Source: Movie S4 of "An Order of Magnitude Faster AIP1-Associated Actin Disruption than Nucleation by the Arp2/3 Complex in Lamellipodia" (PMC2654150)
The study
The authors use fluorescence microscopy of live XTC cells, a Xenopus fibroblast line, to study how actin filaments are disrupted and rebuilt in lamellipodia, the thin protrusions at the cell edge. They focus on cofilin, which severs actin filaments, and its partner AIP1.

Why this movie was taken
It tests the role of cofilin in the response to serum. The cell overexpresses mRFP-tagged human LIM-kinase 1 (hLIMK-1), which phosphorylates and inactivates cofilin. Only co-expressed EGFP-actin is shown (grey; brighter means more actin). Cells spread on poly-L-lysine-coated glass without serum, then medium with 5% fetal calf serum (FCS) is perfused in. A companion movie shows a serum-stimulated cell expressing EGFP-actin, without the LIMK description. Single panel; the printed clock (minute:second) runs from 00:00 to 20:00 over 81 frames, about 15 s apart if evenly spaced. The label "FCS" presumably marks frames after serum addition. Scale bar 5 µm according to the caption.

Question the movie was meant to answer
How do actin and the cell edge behave before and after serum is added when cofilin is inactivated by LIMK1 overexpression?

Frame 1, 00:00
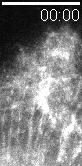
This is the margin of a Xenopus fibroblast, where actin filaments normally assemble against the plasma membrane and push it outward as a lamellipodium. In other work, Arp2/3-nucleated branches grow at the tip, the network flows back toward the cell body, and filaments are disassembled throughout it. Cofilin, helped by AIP1, severs older filaments, which frees monomer for new growth and may also remodel filament ends. Overexpressed LIMK1 should phosphorylate cofilin on serine 3 and stop it binding actin, so the cell should keep polymerizing while clearing filaments poorly. Serum, which typically activates Rac and other growth signals, will test whether the edge can still respond with that turnover impaired.

Before serum, the cell is spread but its edge is irregular: EGFP-actin fades out across uneven lobes, with no continuous bright rim of the kind a strongly polymerizing lamellipodium tip usually shows. Behind the edge, actin is concentrated in dense patches, including a transverse band in the foremost lobe and a thick mass farther back. Deeper still, roughly parallel bundles run toward the margin. The dense patches would fit filaments accumulating when severing is weak, but EGFP-actin does not separate filaments from monomer, and one frame cannot show turnover or flow.

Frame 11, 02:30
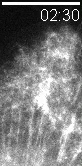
Before serum, the cell margin is mechanically idle: over two and a half minutes the edge moves by less than 0.1 µm, and the same lobes and notches persist. The transverse band in the foremost lobe, the thick mass behind it and the deep bundles all stay within about 0.02 µm of where they began, so retrograde flow is at most about 0.01 µm/min. The finer pattern of strands also keeps its arrangement, with no remodelling detectable above noise. This is an almost frozen network rather than a lamellipodium whose assembly and flow happen to balance.

The persistence fits stable filaments left uncleared by inactive cofilin. Serum deprivation could also quiet the edge by keeping Rac and Arp2/3 activity low, but it need not: before serum, the edge of the serum-starved companion cell advances about 2 µm in two minutes while its actin flows inward. That is only one other cell, and a fixed patch here could still exchange subunits internally. No serum label has appeared, so this is the baseline.

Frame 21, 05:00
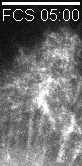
Serum has now reached the cell, with the label present by 03:00, but about two minutes of stimulation have not started protrusion. The foremost lobe keeps its outline, no continuous actin-rich rim forms along the margin, and the transverse band holds its position to within about 0.05 µm, with a rearward creep of the periphery only just detectable. The companion cell had reacted strongly within this delay: its edge collapsed by about 2 µm and began a new protrusion roughly 1.7 minutes after its serum label. Here the edge either is not receiving enough drive or cannot turn it into network breakdown and new assembly. LIMK1 acting on cofilin could explain the latter, but neither severing nor monomer is measured.

The band and the thick mass become fainter, but only as much as the deep meshwork around them, so no selective filament loss is visible. Bleaching, with a small step loss at a focus change around 03:45, is enough to explain the dimming and the less distinct fine bundles. The main bundles and patches persist, so serum has not triggered wholesale filament disassembly.

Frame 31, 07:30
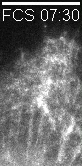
The foremost lobe is now being drawn inward rather than protruding, a movement that set in around 05:00, about two minutes into serum. Its front and the transverse band behind it have moved back together by about 0.35 to 0.4 µm, at roughly 0.15 µm/min, while the thick mass moved less than 0.1 µm and the deep bundles did not move. That difference rules out simple stage drift and shows the peripheral network being drawn inward as a unit, perhaps by myosin tension or weak flow unopposed by assembly at the tip.

Actin-rich specks outside the edge travel the same way, faster. One, first visible about 06:15, moves toward the lobe at about 0.6 µm/min, then slows as it joins an actin-rich spot at the lobe's front by 07:30. A second is visible beyond the lobe by 07:15, also moving inward. Material approaching from outside suggests retraction fibres on the sticky polylysine or shortening filopodia, rather than new filopodia growing out. No continuous actin-rich rim forms. The response is still consistent with LIMK1 limiting actin recycling, but poor signalling to the edge remains possible.

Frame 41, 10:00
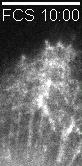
The periphery keeps drawing inward, about seven minutes into serum, and its movement is graded. An isolated actin spot beyond the foremost lobe moves back about 1 µm, at roughly 0.5 µm/min at first and slower as it joins the margin. The front spot and transverse band shift back only about 0.2 to 0.4 µm, while the deep thick mass and bundles barely move. The outer network is therefore compacting against a nearly fixed interior, and the lobe's edge becomes a row of actin-rich points with concave stretches between them.

This weighs against the extensions being newly growing filopodia; shortening filopodia or retraction fibres being pulled in fit better. Assembly at the margin is losing to inward pull, possibly because monomer is poorly recycled. Serum lipids such as LPA can also raise myosin tension through Rho, so contraction may contribute. The spots' survival over minutes fits slow severing by inactivated cofilin, though subunits could still exchange within them.

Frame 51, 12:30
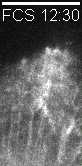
Nine and a half minutes into serum, the margin is still withdrawing and the lobe is flattening. Its sharpest actin-rich point retreats about 0.4 µm, slowing from roughly 0.2 to 0.13 µm/min, and the network at its base moves almost as far, about 0.3 µm. The points shorten slightly and merge into two blunt clumps, and a faint speck outside the lobe is carried inward at a similar pace. The thick mass moves less than 0.1 µm and the deep bundles stay fixed.

This again fits retracting spikes or fibres, rather than protruding filopodia. The slowing may mean that inward tension is being balanced by adhesion or by resistance from the compacted network. The transverse band loses contrast as it drifts back, but it is not losing actin faster than its surroundings: followed as it moves, it keeps its brightness while the network ahead of it brightens by about a fifth relative to the deep meshwork. Gathering or thickening of the front would do this, and local assembly could too. The clumps persist without spreading into a rim, so the enrichment is not producing net protrusion. Weak severing could preserve them and limit monomer supply, but gathering of old filaments would look the same.

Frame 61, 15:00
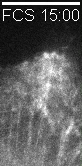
The peripheral network keeps creeping inward about twelve minutes into serum, at a low and fairly steady rate. The two clumps at the lobe's front retreat together by roughly 0.3 µm, near the 0.1 µm/min reached last interval, without spreading, vanishing or seeding a rim. The faint speck outside the lobe moves inward at a similar pace. By 13:45 a second faint streak appears farther out and then drifts back too, so it is probably a retraction fibre or shortening filopodium coming into view rather than a growing one.

The network behind the clumps moves back just as far as they do, about 0.3 µm, while the thick mass moves less than 0.1 µm and the deep bundles hold. The lobe is therefore travelling almost as a block, and the shortening is concentrated between it and the thick mass. Sustained slow pull with long-lived clumps argues against a merely delayed protrusive response. It fits stable filaments and limited monomer recycling under LIMK1, although persistent Rho-driven tension could produce the same creep.

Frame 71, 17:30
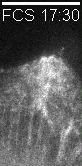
The outer network is still being reeled in more than fourteen minutes into serum, and its thin extension gives way faster than the lobe. The clumps at the lobe's front retreat another 0.2 to 0.3 µm, close to the earlier 0.1 µm/min, while the thick mass and deep bundles hold. By the end the clumps have partly joined into a short cap, but it forms as the edge withdraws, so gathering of existing filaments is more likely than a new polymerizing rim.

The faint outer streak moves inward at roughly 0.2 µm/min until 17:00, then covers about 0.5 µm in 30 seconds, near 1 µm/min. At 17:15 it is caught midway, shorter and brighter, and by 17:30 it is a compact, hooked spot touching the speck beside the lobe's shoulder, so one structure very probably recoiled and condensed. The hook suggests a retraction fibre or filopodium that lost its distal attachment and buckled. Such release points to tension in the extension, though not to its source. Protrusion remains absent, consistent with LIMK1-impaired turnover, but Rho-driven contraction is not excluded.

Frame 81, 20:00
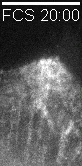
The recoiled extension is absorbed into the margin, and the edge ends the movie without protruding after about 17 minutes in serum. The hooked spot moves inward nearly 0.5 µm by 18:45, at roughly 0.4 µm/min, then slows to the pace of the cap as a blunt stub on the lobe's shoulder. That fast-then-slow course supports a retraction fibre or filopodium giving up stored tension until it meets the denser network. The cap of clumps behind it retreats only about 0.2 µm, near the earlier 0.1 µm/min, while the thick mass and deep bundles stay put. In the last frames a faint actin speck is just visible about 0.6 µm ahead of the cap, too briefly to tell which way it moves.

After serum, this cell has shown neither a spreading actin-rich rim nor wholesale loss of its old actin structures. The companion cell did both kinds of change: its edge collapsed by about 2 µm in little more than a minute, then rebuilt a bright, protruding lamellipodium. The simplest reading is that LIMK1-inactivated cofilin leaves filaments stable and monomer perhaps scarce, so the old network is neither cleared quickly nor replaced. Two cells cannot prove it, because phospho-cofilin, monomer and myosin activity are unseen and the cells differed even before serum.

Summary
A fibroblast edge advances when actin assembly at the membrane outpaces inward flow and pull. Disassembly, largely through cofilin and AIP1, recycles subunits for that assembly. Overexpressed LIMK1 should inactivate cofilin, leaving filaments stable and monomer perhaps scarce.

Before serum (00:00 to about 03:00), the margin neither advanced nor retracted, and its actin network was almost frozen, with flow of at most about 0.01 µm/min. Serum was present by 03:00, yet the edge had barely moved at 05:00. From then the foremost lobe withdrew, at about 0.15 µm/min at first, and actin specks outside it travelled inward faster. By 10:00 the lobe ended in actin-rich points with concave stretches between them. The points merged into clumps by 12:30 to 15:00, and a thin extension, probably a retraction fibre or shortening filopodium, recoiled at 17:00 to 17:30 and was drawn in. The lobe retreated nearly 2 µm overall, more slowly toward the end, and the neighbouring side lobe about 1 µm. The thick mass behind moved about 0.3 µm and the deep bundles barely moved. The lobe travelled almost as a block, so most shortening lay between it and the thick mass.

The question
The movie answers descriptively but only partly explains. With LIMK1 overexpressed, the edge was idle before serum (00:00 to 02:30). Afterwards it formed no spreading lamellipodium or continuous actin-rich rim; 05:00 shows no early protrusion, and 10:00, 15:00 and 20:00 show slow retraction. The companion serum-starved cell behaved differently: before serum its edge advanced over inwardly flowing actin, and after serum the edge collapsed by about 2 µm in little more than a minute, then re-extended about 1 µm with denser actin. Retraction after serum is therefore not peculiar to LIMK1. What this cell lacks is the speed, the clearance of the old network and the rebuilding. This fits a need for active cofilin in serum-induced actin renewal. In B cells, depleting cofilin or AIP1 (Wdr1) also slowed retrograde flow, although inhibiting LIMK did so too [PMC8076898], so balance matters. It is not proof: these are small regions of two cells that differed from the start, with no phospho-cofilin, turnover or monomer measurement. Kinase-dead LIMK1 and rescue with nonphosphorylatable S3A cofilin would provide the missing comparisons.

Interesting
1. Retraction starts only after serum, with a lag of about two minutes. The companion cell's faster collapse suggests that serum triggers an inward pull, perhaps through Rho and myosin, in both cells. Confidence is moderate, because perfusion disturbed the image in both and slow spontaneous retraction is possible. Test with mock perfusion, LPA alone, and ROCK or myosin inhibition; ROCK also activates LIMK, so direct myosin inhibition is cleaner.

2. The lobe's front becomes bright relative to the interior between 07:30 and 20:00. The thick mass and deep meshwork dim nearly in parallel, as bleaching would make them, while the moving transverse band holds its brightness and the network ahead of it rises to match. Selective filament loss from the mass is therefore unlikely; compaction, thickening or new assembly at the front could explain it. Confidence is moderate for the redistribution, low for its cause. Test with single-molecule actin speckles, a volume marker and photoactivated actin.

3. The ragged margin becomes smoother and arched around one actin-rich apex by 15:00 to 20:00. The apex may be an anchored site resisting tension, although it also creeps inward. Confidence is low. Test with paxillin imaging, traction measurements and laser cutting of the edge.

